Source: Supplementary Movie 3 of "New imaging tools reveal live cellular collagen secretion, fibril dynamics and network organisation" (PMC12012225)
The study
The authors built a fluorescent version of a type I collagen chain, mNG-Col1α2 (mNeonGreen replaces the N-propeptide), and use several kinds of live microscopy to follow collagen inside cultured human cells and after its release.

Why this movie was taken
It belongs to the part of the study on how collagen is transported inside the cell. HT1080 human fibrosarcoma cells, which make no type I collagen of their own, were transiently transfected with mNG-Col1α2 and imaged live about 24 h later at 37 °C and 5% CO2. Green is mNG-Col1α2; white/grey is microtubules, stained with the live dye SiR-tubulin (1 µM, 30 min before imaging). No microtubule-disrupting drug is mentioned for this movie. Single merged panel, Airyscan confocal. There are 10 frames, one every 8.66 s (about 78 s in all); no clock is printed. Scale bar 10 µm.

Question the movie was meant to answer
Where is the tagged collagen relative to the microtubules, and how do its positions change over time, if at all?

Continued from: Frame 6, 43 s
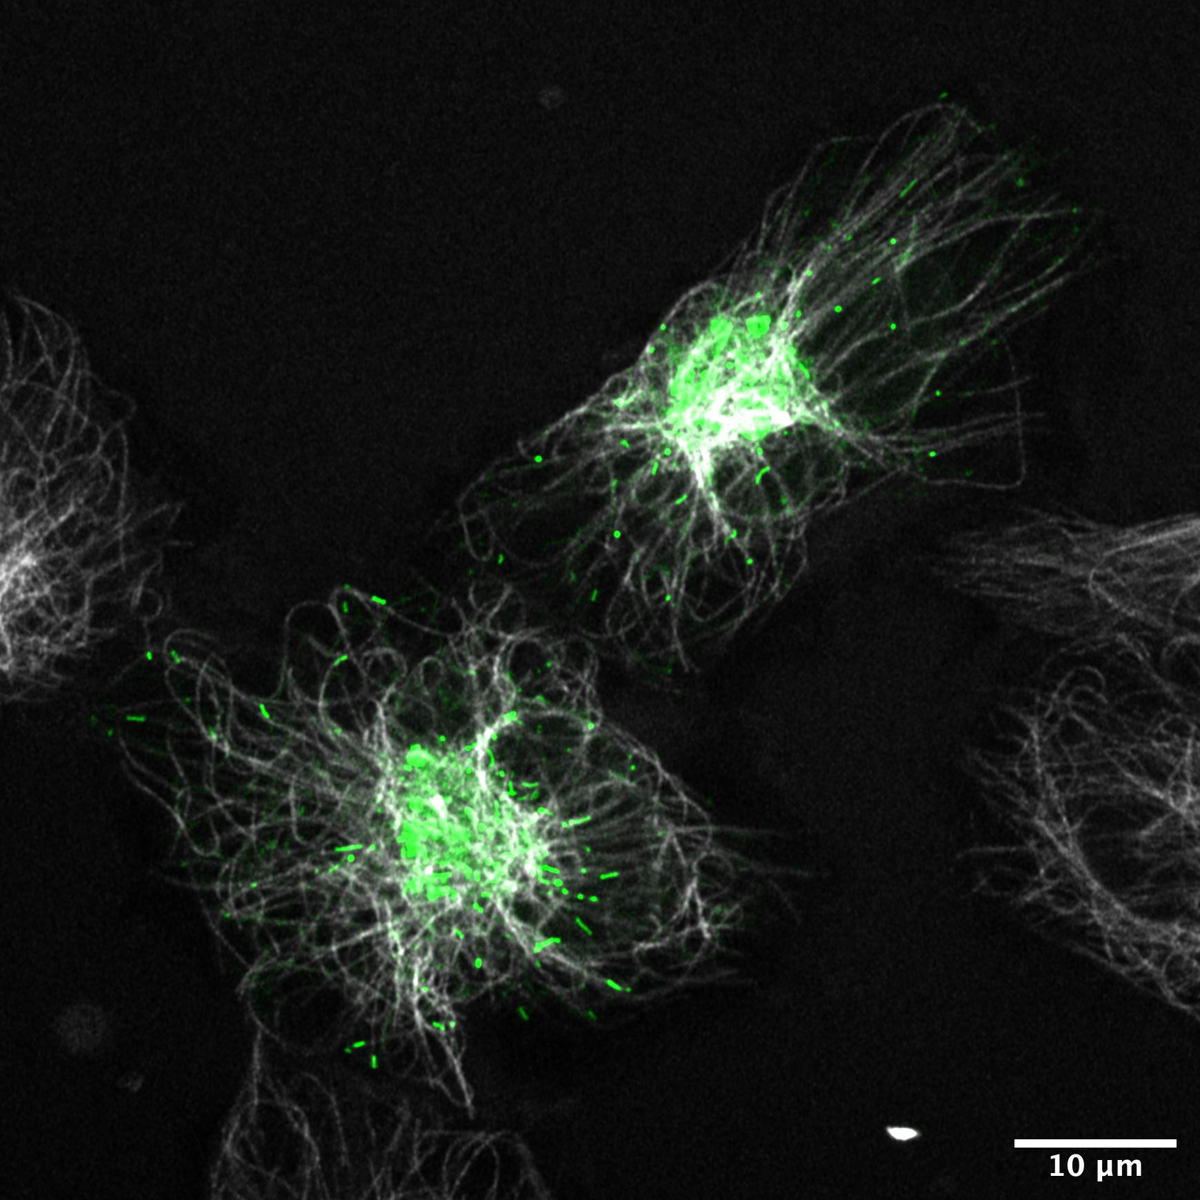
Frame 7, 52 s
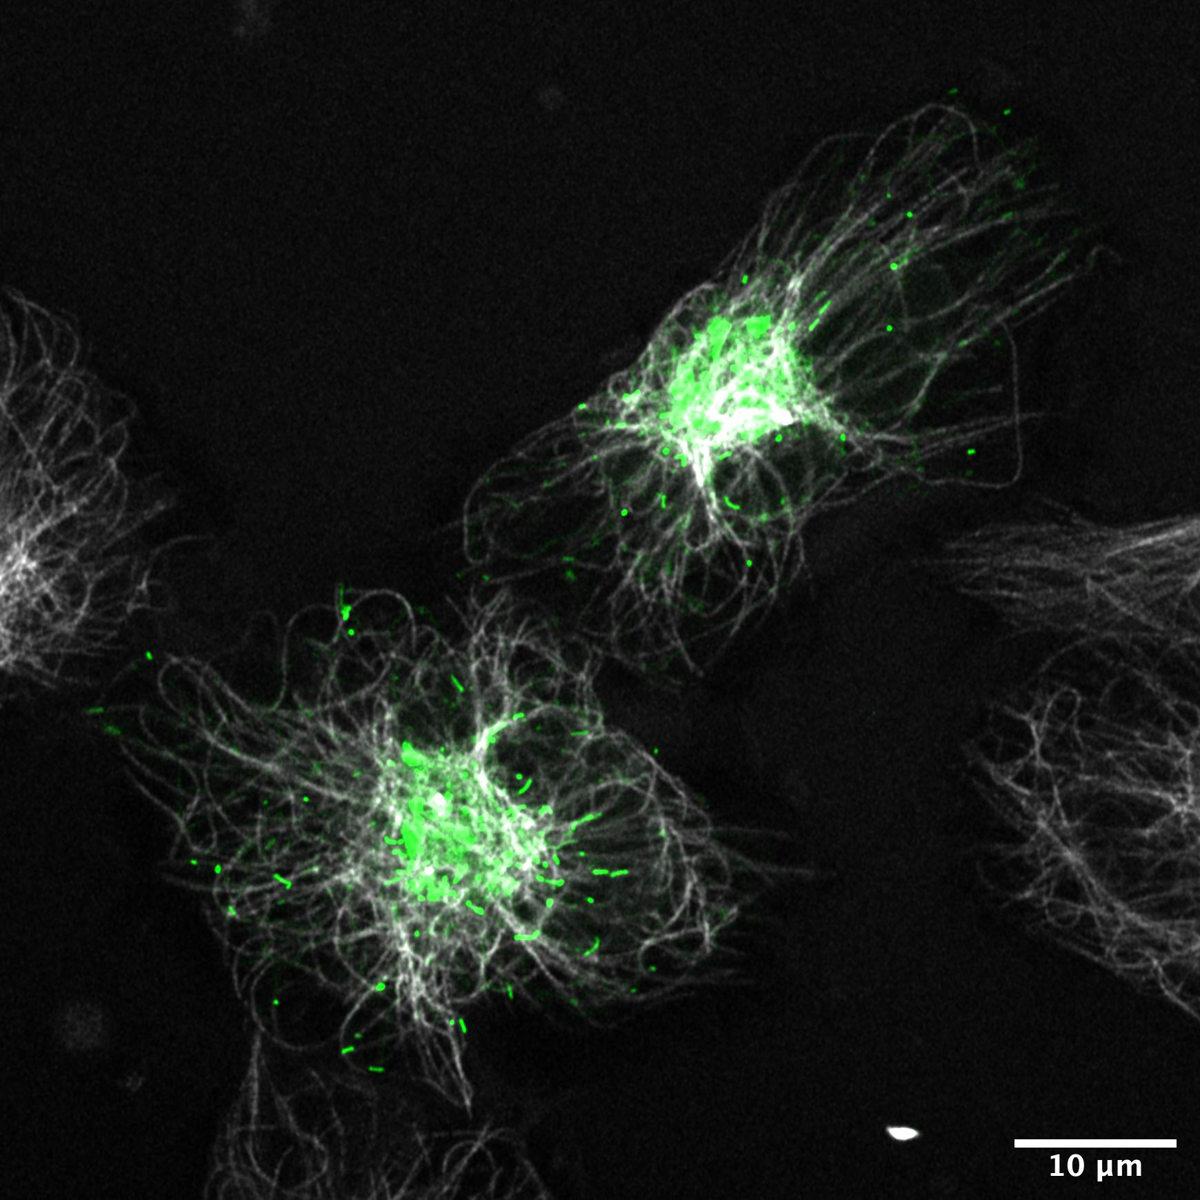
The lower cell may be sending a carrier to its left tip, and the fan on its nuclear side stays busy. The rod that appeared near the left margin may now lie about 2.5 µm farther out along its axis, at the tip of the cell (net 0.3 µm/s), as plus-end-directed transport, probably by kinesin, would produce. The match is tentative: the rod at the tip is dimmer, a second carrier near the tip is almost as good a partner, and faint collagen was already there at 26–43 s. Collagen at the tip has nevertheless increased; release is not shown.

Traffic may also run the other way. On the thick nuclear-side bundle, a rod now lies about 1.2 µm nearer the cluster, perhaps moved by dynein, though it may be a different carrier. In the fan, one rod stays near its position, while another has been replaced by two rods end to end, through division or a follower catching up.

At the lower edge, the slow pair shifted under 1 µm and one rod seems to have turned, more like loose tethering than directed transport. In the upper cell, a dot may have moved 2.3 µm outward while others stayed put. Both central stores persist.

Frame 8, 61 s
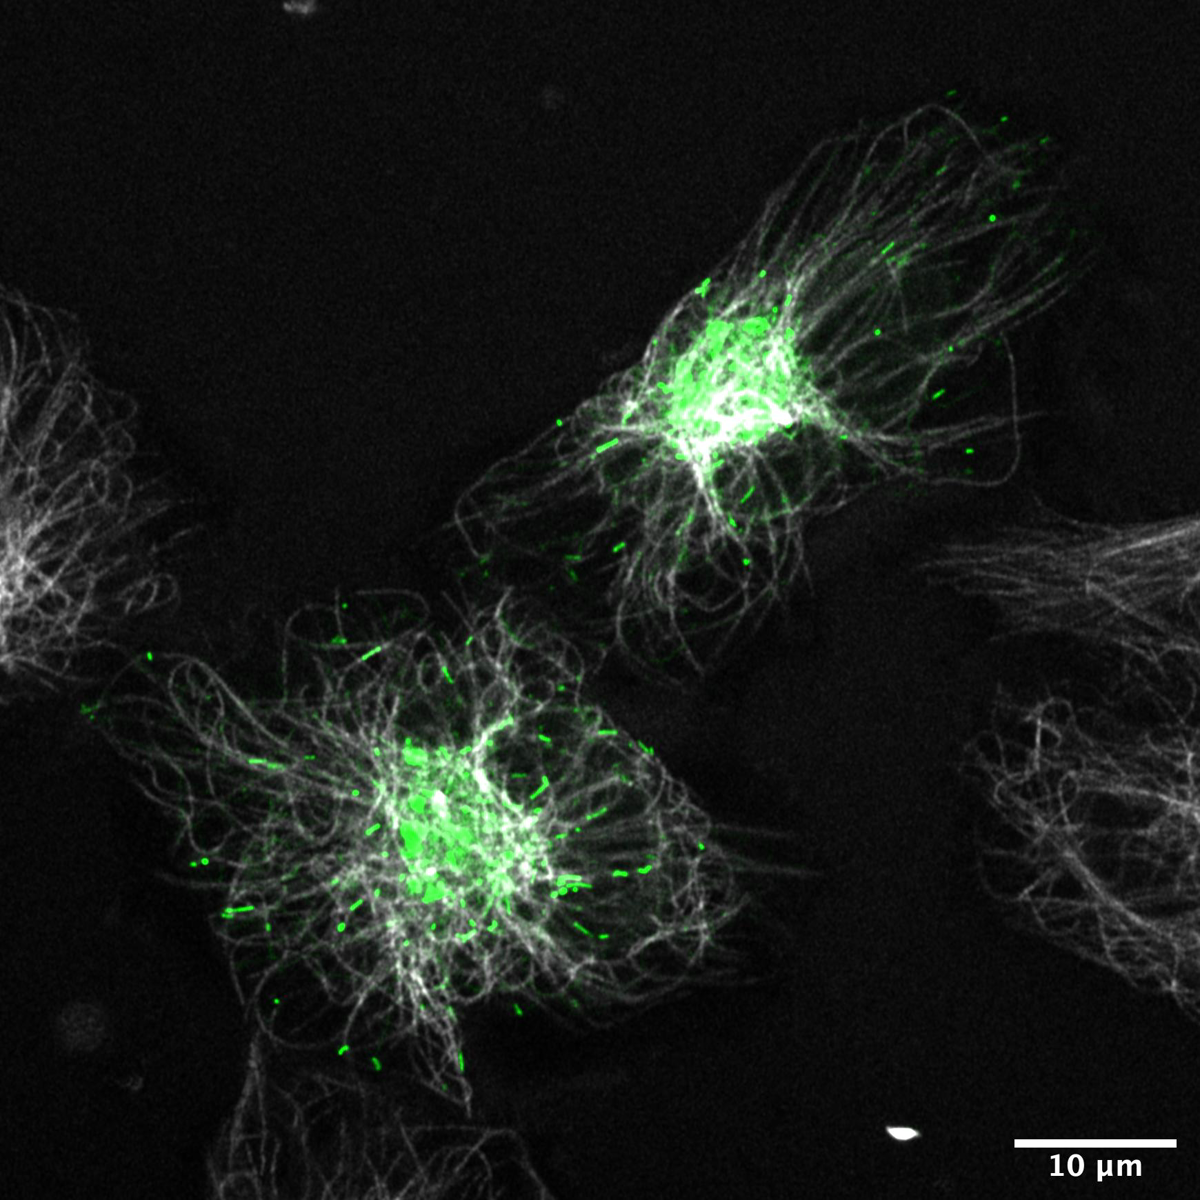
Carriers in the lower cell's fan may be advancing in file. Two end-to-end rods still lie over the probable nuclear region, now about 1.2 and 1.6 µm farther out along the same line. If they are the same rods, each was probably pulled by its own motors at a net 0.15–0.2 µm/s, which supports a follower on a shared track. The rear rod, however, lies exactly where the leading one was, so the leader may instead have stayed still while its neighbour left and another carrier arrived ahead of it. At the cluster's edge behind them, several parallel tubules now point along the fan. They may be leaving or queuing to enter; no detachment is resolved.

Another rod runs about 2.2 µm toward the tip of the lower protrusion, along its microtubules, while the slow pair beside it barely moves and one member turns again, as expected of tethering. At the left tip, collagen remains within about 0.5 µm of its last position, so whatever carried it there has probably stalled where the tracks end. In the upper cell, new rods follow the microtubules while two dots stay still. Both central stores persist.

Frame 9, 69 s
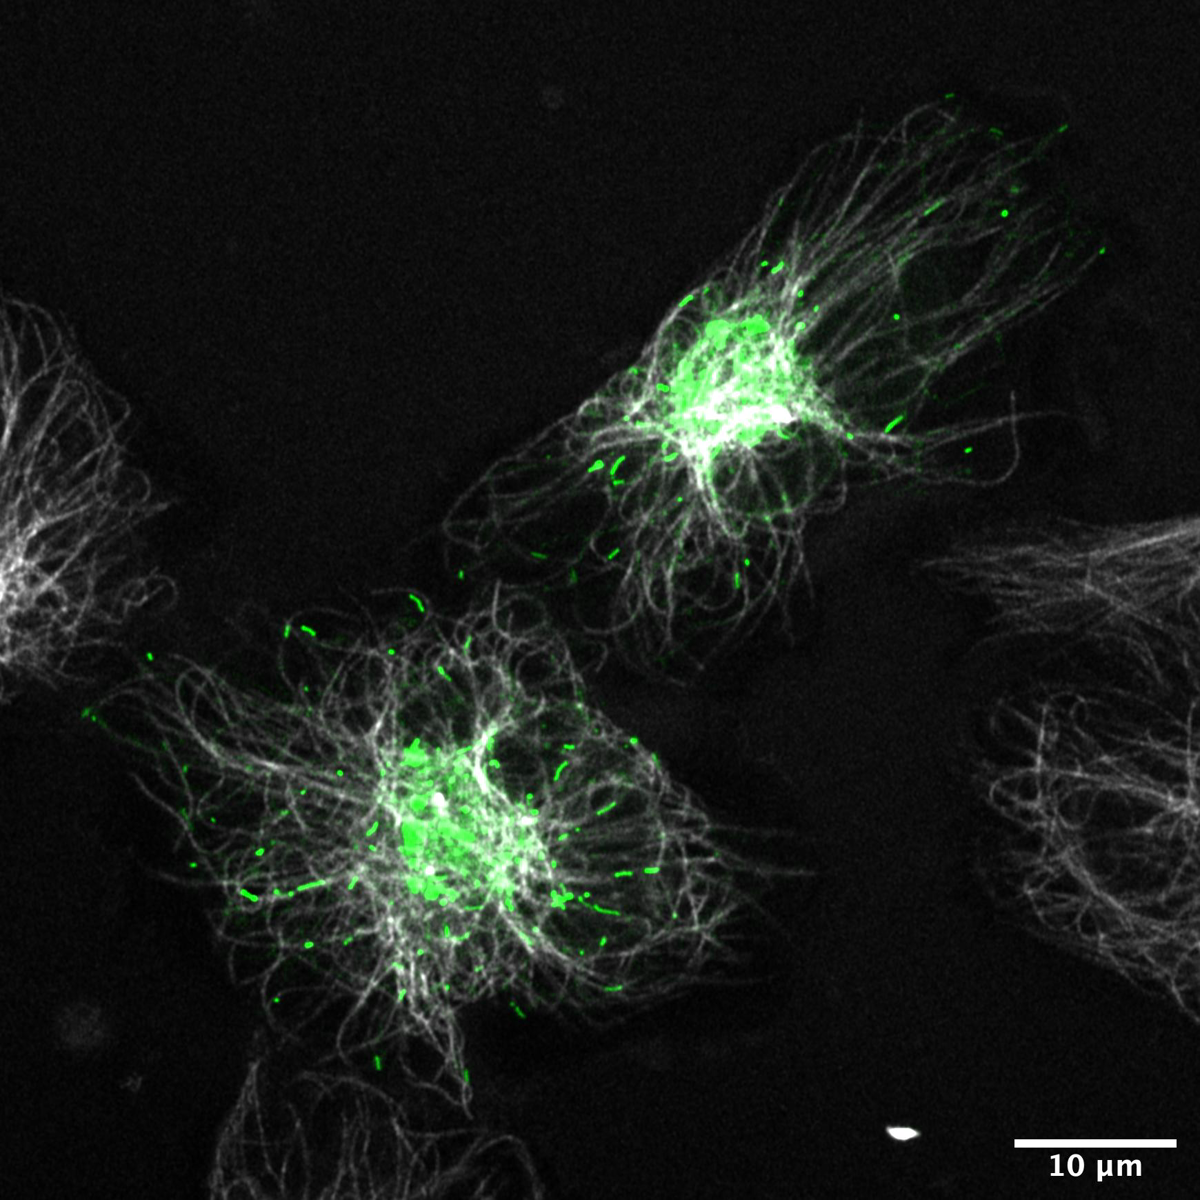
The two end-to-end rods in the lower cell's fan have mostly paused, while traffic starts or arrives elsewhere. They gain only about 0.2 and 0.4 µm, as expected if their motors stall or disengage without the carriers leaving the track. Behind them, the parallel tubules have given way to a compact clump, with dots and a slender, curved rod strung along the fan just beyond it. Some have probably departed, though the rod could be a carrier already nearby and detachment is still unresolved.

On the opposite side, rods and dots form a row about 5 µm long pointing toward the cluster, probably sharing a filament or bundle.

The upper cell may carry both directions: one rod appears about 3.8 µm farther out along its axis, another about 3.3 µm nearer the centre. Both matches are tentative, but the runs would fit kinesin and dynein respectively. A marginal dot there stays still. One of the lower cell's slow pair is gone after staying within about 1 µm since the start; it may have been freed from a tether, released or lost from focus. Both central stores persist.

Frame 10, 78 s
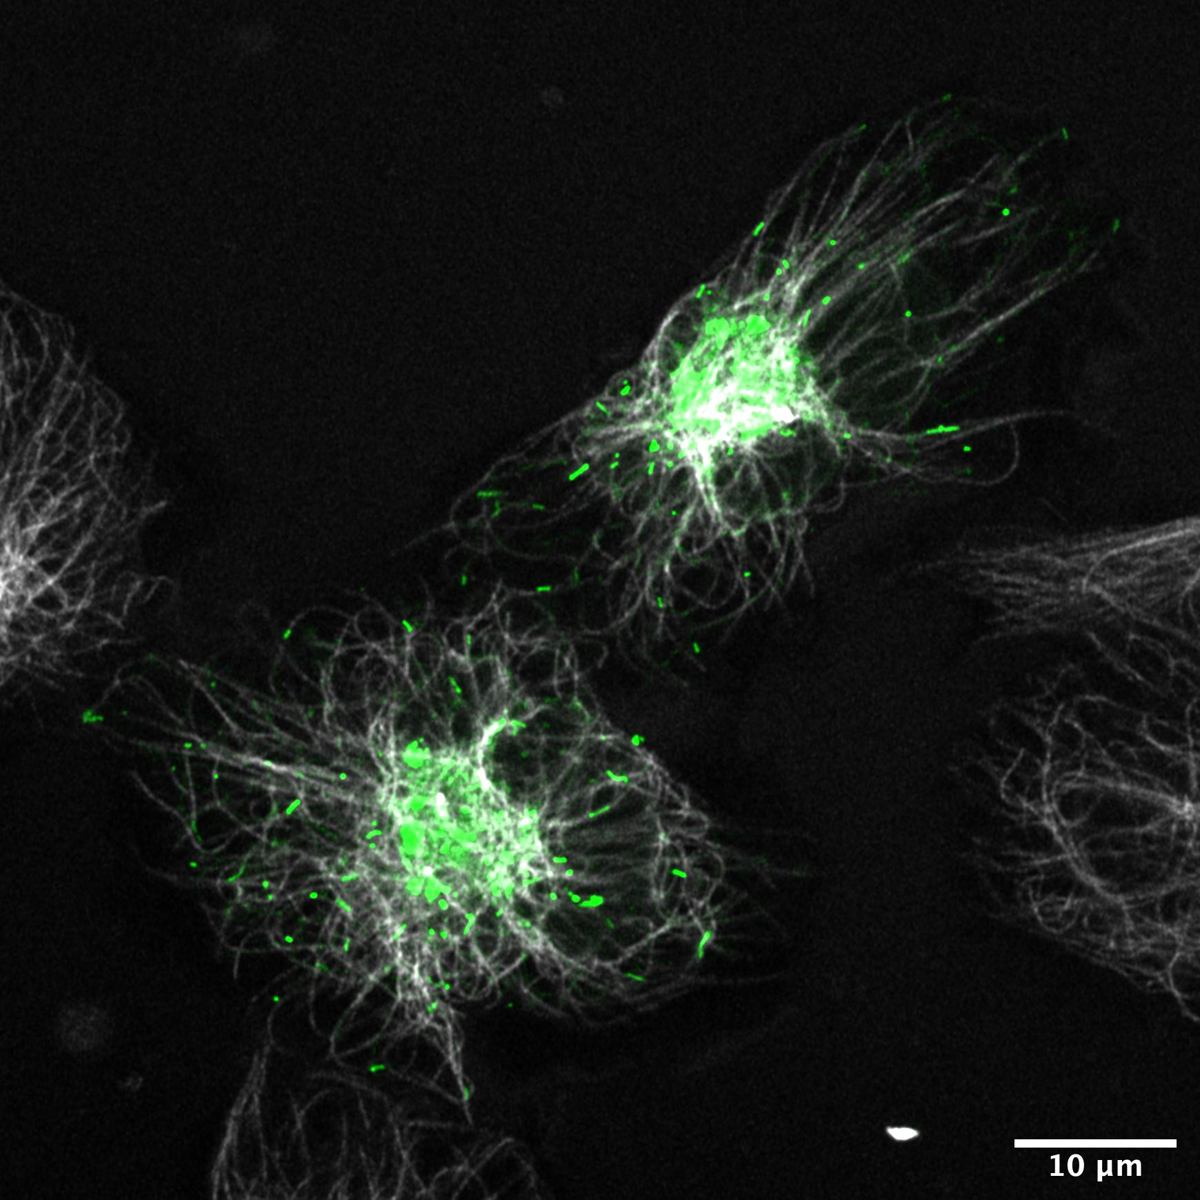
Collagen has gathered at the lower cell's left tip, where its signal has about doubled since the last frame into a clump about 1 µm across at the ends of the microtubules. Carriers probably keep arriving there faster than they leave, though refocusing could contribute. A nearby dot that had sat still at the margin since 35 s has vanished, by release, transport or loss of focus.

In the fan, the leading rod may have advanced about 1.7 µm outward, as expected if motors re-engage, though its follower cannot be placed. At the cluster's edge, the clump is replaced by an elongated compartment about 1.7 µm farther out, with dots behind it. It may have left for the periphery, but it could also be the slender rod returning and contracting. The row on the opposite side has dispersed, so any shared track was used only briefly.

In the upper cell, a rod appears about 3 µm farther out along a microtubule bundle (net 0.35 µm/s, if the same), while a neighbouring dot stays put. The remaining slow rod of the lower cell turns in place, still probably tethered.

Over 78 s, collagen carriers were repeatedly aligned with microtubules, and their fast, uneven turnover around persistent central stores fits motor transport with pauses. Dependence on microtubules and secretion remain untested here.

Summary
In this system, microtubules serve as tracks along which motors probably move collagen carriers between a central store and the periphery. Two transfected HT1080 cells held most mNG-Col1α2 in a dense cluster where microtubules converge, probably around the Golgi, and this store persisted from 0 to 78 s. Smaller dots and rods, mostly 0.5–2 µm long, turned over outside it: about four in five had left their place by the next frame. About half of the rods pointed within 20° of the local microtubule direction, against about 30% expected from filaments 2 µm away. Candidate outward runs averaged about 0.15–0.45 µm/s, but only short moves can be matched, so faster carriers are missed. Collagen at the lower cell's left tip, faint at 26–43 s, rose severalfold by 78 s. Candidate inward moves (52, 69 s) were no commoner than chance pairing. Some carriers paused, and possible restarts followed at 78 s. The microtubules also bent, so small displacements may be passive. No detachment from the store or secretion was resolved.

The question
The movie answers this partly. Location is fairly clear: tagged collagen is densest where microtubules converge, and many peripheral carriers lie on or parallel to filaments (17, 43 and 61 s). Overlap in the crowded cluster proves little, but aligned carriers in the sparser periphery are stronger evidence. Positions clearly change: in any two successive frames most peripheral carriers have been replaced while the central stores stay put. How individual carriers move is less certain, because at 8.66 s intervals in one focal plane most cannot be matched. Outward moves of 1–4 µm along a rod's own axis were found for about 12% of rods between successive frames, against 3% between frames 35 s or more apart, so some of these runs are probably real; for inward moves both figures were about 8%. Motor transport is the likeliest explanation. Dependence on microtubules is untested here, but in the study's colchicine movie filaments are lost and carriers barely move.

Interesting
1. Collagen built up at the lower cell's left tip from 26 to 78 s, about sixfold after 43 s. Carriers could be docking before release, or waiting at the tracks' ends; in other cells, secretion is concentrated at hotspots beside focal adhesions (PMC6605799). I am fairly sure of the build-up, but unsure why. TIRF imaging with a pH-sensitive collagen tag, or with exocyst and focal adhesion markers, would test for docking and fusion.

2. Near the lower cell's edge, one rod stayed within about 1 µm from 0 to 61 s and another from 35 to 78 s, both turning in place, while a dot at the left margin sat still from 35 to 69 s and then vanished. They may be tethered to membrane or actin, or the rods may even lie outside the cell; confidence is good for slow motion, low for cause. Faster imaging with membrane and actin markers, plus surface antibody staining without permeabilisation, would help.

3. Mobile carriers often look like rods here, whereas in the study's faster HT1080 movie (206 ms per frame) most are dots about 0.5 µm long. Some rods may be dots smeared by movement, though the slow rods kept a length of about 1 µm and so are probably truly elongated. The cells and settings differ, so this is a guess; fast imaging of these same cells would settle it.

4. Large compartments at the edges of both clusters persisted while small carriers turned over. They may be dilated Golgi, or lysosomes holding α2 chains that lack α1 partners. Persistence is clear, identity a guess. GM130 and LAMP1 markers, and α1 co-expression, would distinguish these.

